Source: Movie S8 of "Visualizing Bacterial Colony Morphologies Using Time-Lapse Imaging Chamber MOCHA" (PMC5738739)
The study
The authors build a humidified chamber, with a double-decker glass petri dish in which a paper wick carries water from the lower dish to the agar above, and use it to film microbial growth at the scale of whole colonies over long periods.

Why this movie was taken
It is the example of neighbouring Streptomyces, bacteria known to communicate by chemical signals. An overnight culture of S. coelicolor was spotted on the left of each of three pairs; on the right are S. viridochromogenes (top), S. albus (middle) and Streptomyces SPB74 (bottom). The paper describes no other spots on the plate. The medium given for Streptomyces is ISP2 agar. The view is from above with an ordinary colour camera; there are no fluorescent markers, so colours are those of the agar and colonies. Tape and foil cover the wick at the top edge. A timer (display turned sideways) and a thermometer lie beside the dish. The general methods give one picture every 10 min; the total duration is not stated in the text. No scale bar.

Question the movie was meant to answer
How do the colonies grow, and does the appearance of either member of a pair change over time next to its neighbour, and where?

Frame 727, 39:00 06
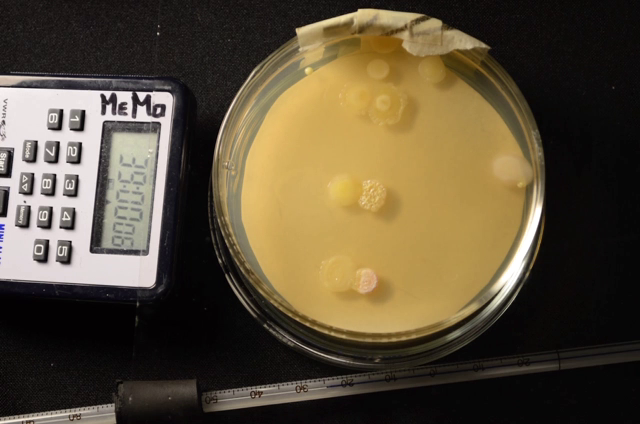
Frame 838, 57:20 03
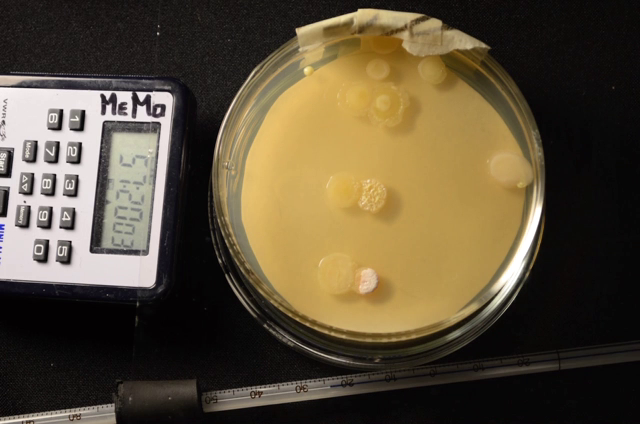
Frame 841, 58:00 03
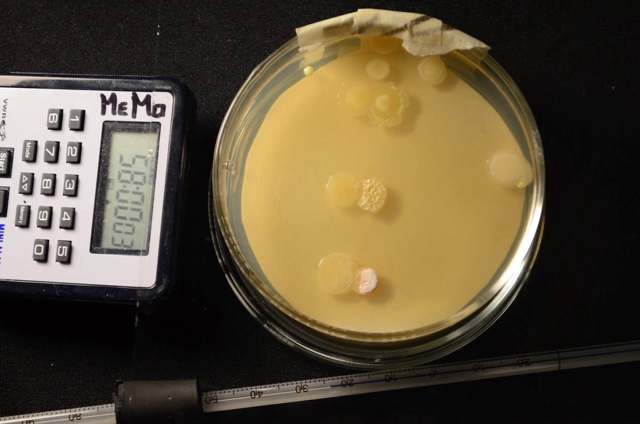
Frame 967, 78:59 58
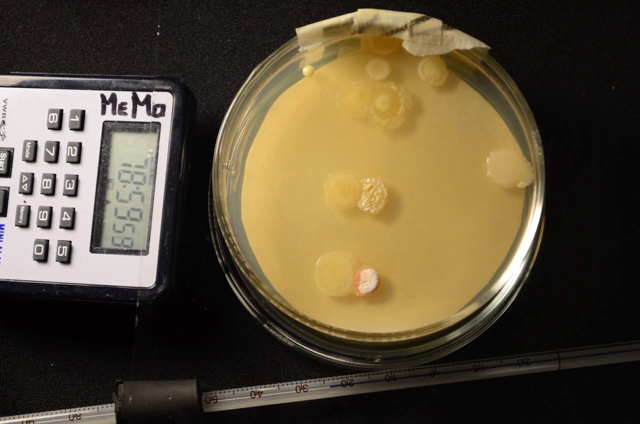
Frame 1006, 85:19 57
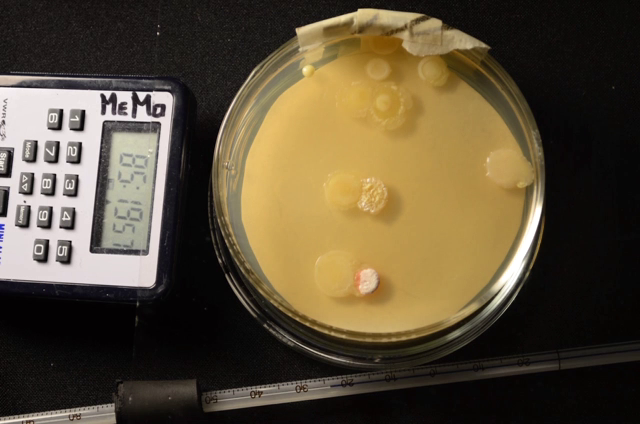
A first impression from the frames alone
SPB74 splits into a white, rough zone and an unwhitened contact strip that reddens about 15 h later. Seen: most of SPB74 whitens and roughens from about 132 h. A strip along S. coelicolor stays unwhitened, colours orange at about 148-154 h and is orange-red at 185 h. The other two contacts do not redden. Known: white, rough surfaces in streptomycetes often mean aerial hyphae, and neighbours can alter development and pigment. Inference: blocked aerial growth and added pigment may be separate steps, because the strip was pale before it coloured. Wetness at the contact line, nutrient competition, or pigment made by S. coelicolor hyphae at the seam remain open. There is one pair and no solitary control.

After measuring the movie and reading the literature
Bacterial colony stays bare, then reddens, beside neighbour
In the single pair filmed, one Streptomyces colony turned white and rough except along the edge touching its neighbour, and about a day later that bare edge turned strongly red; the cause was not tested.

First, the limits: this is one pair in one movie. There is no solitary SPB74, no replicate, and the two other movies opened contain no Streptomyces pair. Cause and mechanism are untested.

What is seen. S. coelicolor sits left of three other streptomycetes. Streptomyces SPB74, bottom, turns orange (core a* 13.8 at 125 h). From 129 h its surface whitens and roughens, half complete at 143 h; in streptomycetes this usually means aerial hyphae (established knowledge, not verified here). A strip facing S. coelicolor does not whiten, apart from a 2-pixel advance of the white edge. It lies inside the outline SPB74 had before the colonies merged at about 108-118 h. The strip then reddens: above noise at 155 h, half-way at 169 h, a* 24.6 at 185 h. The reader's order is right in 1 of 1 pair, but the lag is 26 h, not about 15 h. Neither of the 2 other seams reddens, agar stays nearly flat, and registration is about a pixel or better.

Lamp control. The facing edge also looks paler at 125 h, but so does its mirror image about the lamp axis (a* 9 vs 10 at 180 and 90 degrees). Early paleness is therefore not evidence of a partner effect. The bare zone (white radius 4.5 vs 10.5 px at 145 h) and late red (25 vs 13) pass the same test.

What it may mean. I favour local block or delay of aerial growth with SPB74's own pigment showing in the uncovered edge (about 55%). The reader's 'added pigment' is not shown: the rest of the colony also coloured and was then hidden by white. It is not excluded either, since the strip ends redder than the core ever visibly was. Pigment from S. coelicolor is possible but its own colony stays yellow. A wet seam could prevent whitening.

Source and literature. The source reports pink on SPB74's facing side 'visible 3 days after inoculation', without whitening, bare strip or order; Fig 2h is too small to show it. At three days the facing side is not measurably pink. Nearest paper: a neighbour reduces facing-side aerial hyphae of S. coelicolor by depleting iron (PMC8262882). Contact-limited pigment is known in S. lividans (PMC4636228). A 2013 study of these strain pairs could not be read. New here is only the timed sequence in SPB74. Deciding tests: solitary SPB74, graded distance, iron, view from below, pigment-less partner.

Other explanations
1. Contact-induced extra pigment in SPB74, separate from its usual orange (about 25%). For: redder than the core ever visibly was; rises about 40 h after the gap closed (108-118 h); centred on the partner. Against/limit: core substrate colour hidden after 145 h; no solitary control.
2. Red made by S. coelicolor hyphae in, or pigment diffusing into, the strip (about 15%). For: S. coelicolor makes red pigment beside these partners on ISP2 (PMC8510531). Against: its own body beside SPB74 stays a* 4-5 and the other two seams do not redden; red lies in SPB74's footprint. Single hyphae cannot be resolved.
3. Optical or recording artefact (about 2%). Against: registration, flat agar and seams, and the mirror test. The lamp does account for the early a* gradient.
4. Other causes, including the unlisted colonies on the plate, about 3%.
Compatible with any of the above: a wet film stopping whitening, about 20% as the cause of the bare strip. For: glistening dots at the seam. Against: does not explain red. Untested.

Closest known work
Nearest: PMC8262882 (opened): S. coelicolor beside Amycolatopsis AA4 has reduced aerial hyphae on the facing side through iron depletion; red-pigment and aerial programmes are separable. Differs: S. coelicolor is the affected partner there, SPB74 here; no late red strip in passages read.
PMC5738739 (source, opened): pink on the facing side of SPB74; not whitening or order.
PMC4636228 (opened): S. lividans pigments only where it directly touches a mycolic-acid bacterium, a day after contact; no bare strip in passages read.
PMC8510531 (opened): same strain pair on ISP2, pigment scored in S. coelicolor; SPB74's own colour not found in passages read, figures not viewable.
PMC13061897 (opened): paired Streptomyces on ISP2, facing-side growth and aerial hyphae promoted through desferrioxamine; opposite sign.
PMC3747584: earlier study of these pairs, cited by PMC8510531; not in the open collection, unread, and could already show this.
Left as new: the timed order (bare edge, then red 26 h later) in SPB74, one pair.

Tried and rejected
Camera shift or splice: rejected. S. coelicolor advancing over agar to form the strip: red lies inside the old SPB74 outline, though hyphae invading it cannot be excluded. Early partner-directed paleness: rejected, since mirror angles about the lamp axis match at 125 h and the gradient's phase follows the lamp. Uniform reddening of all bare rim: excess mostly 2-4 elsewhere, but 8.6 at 120 degrees. Repeats in other movies: none with these strains. All ten literature searches returned no report of SPB74's own strip.

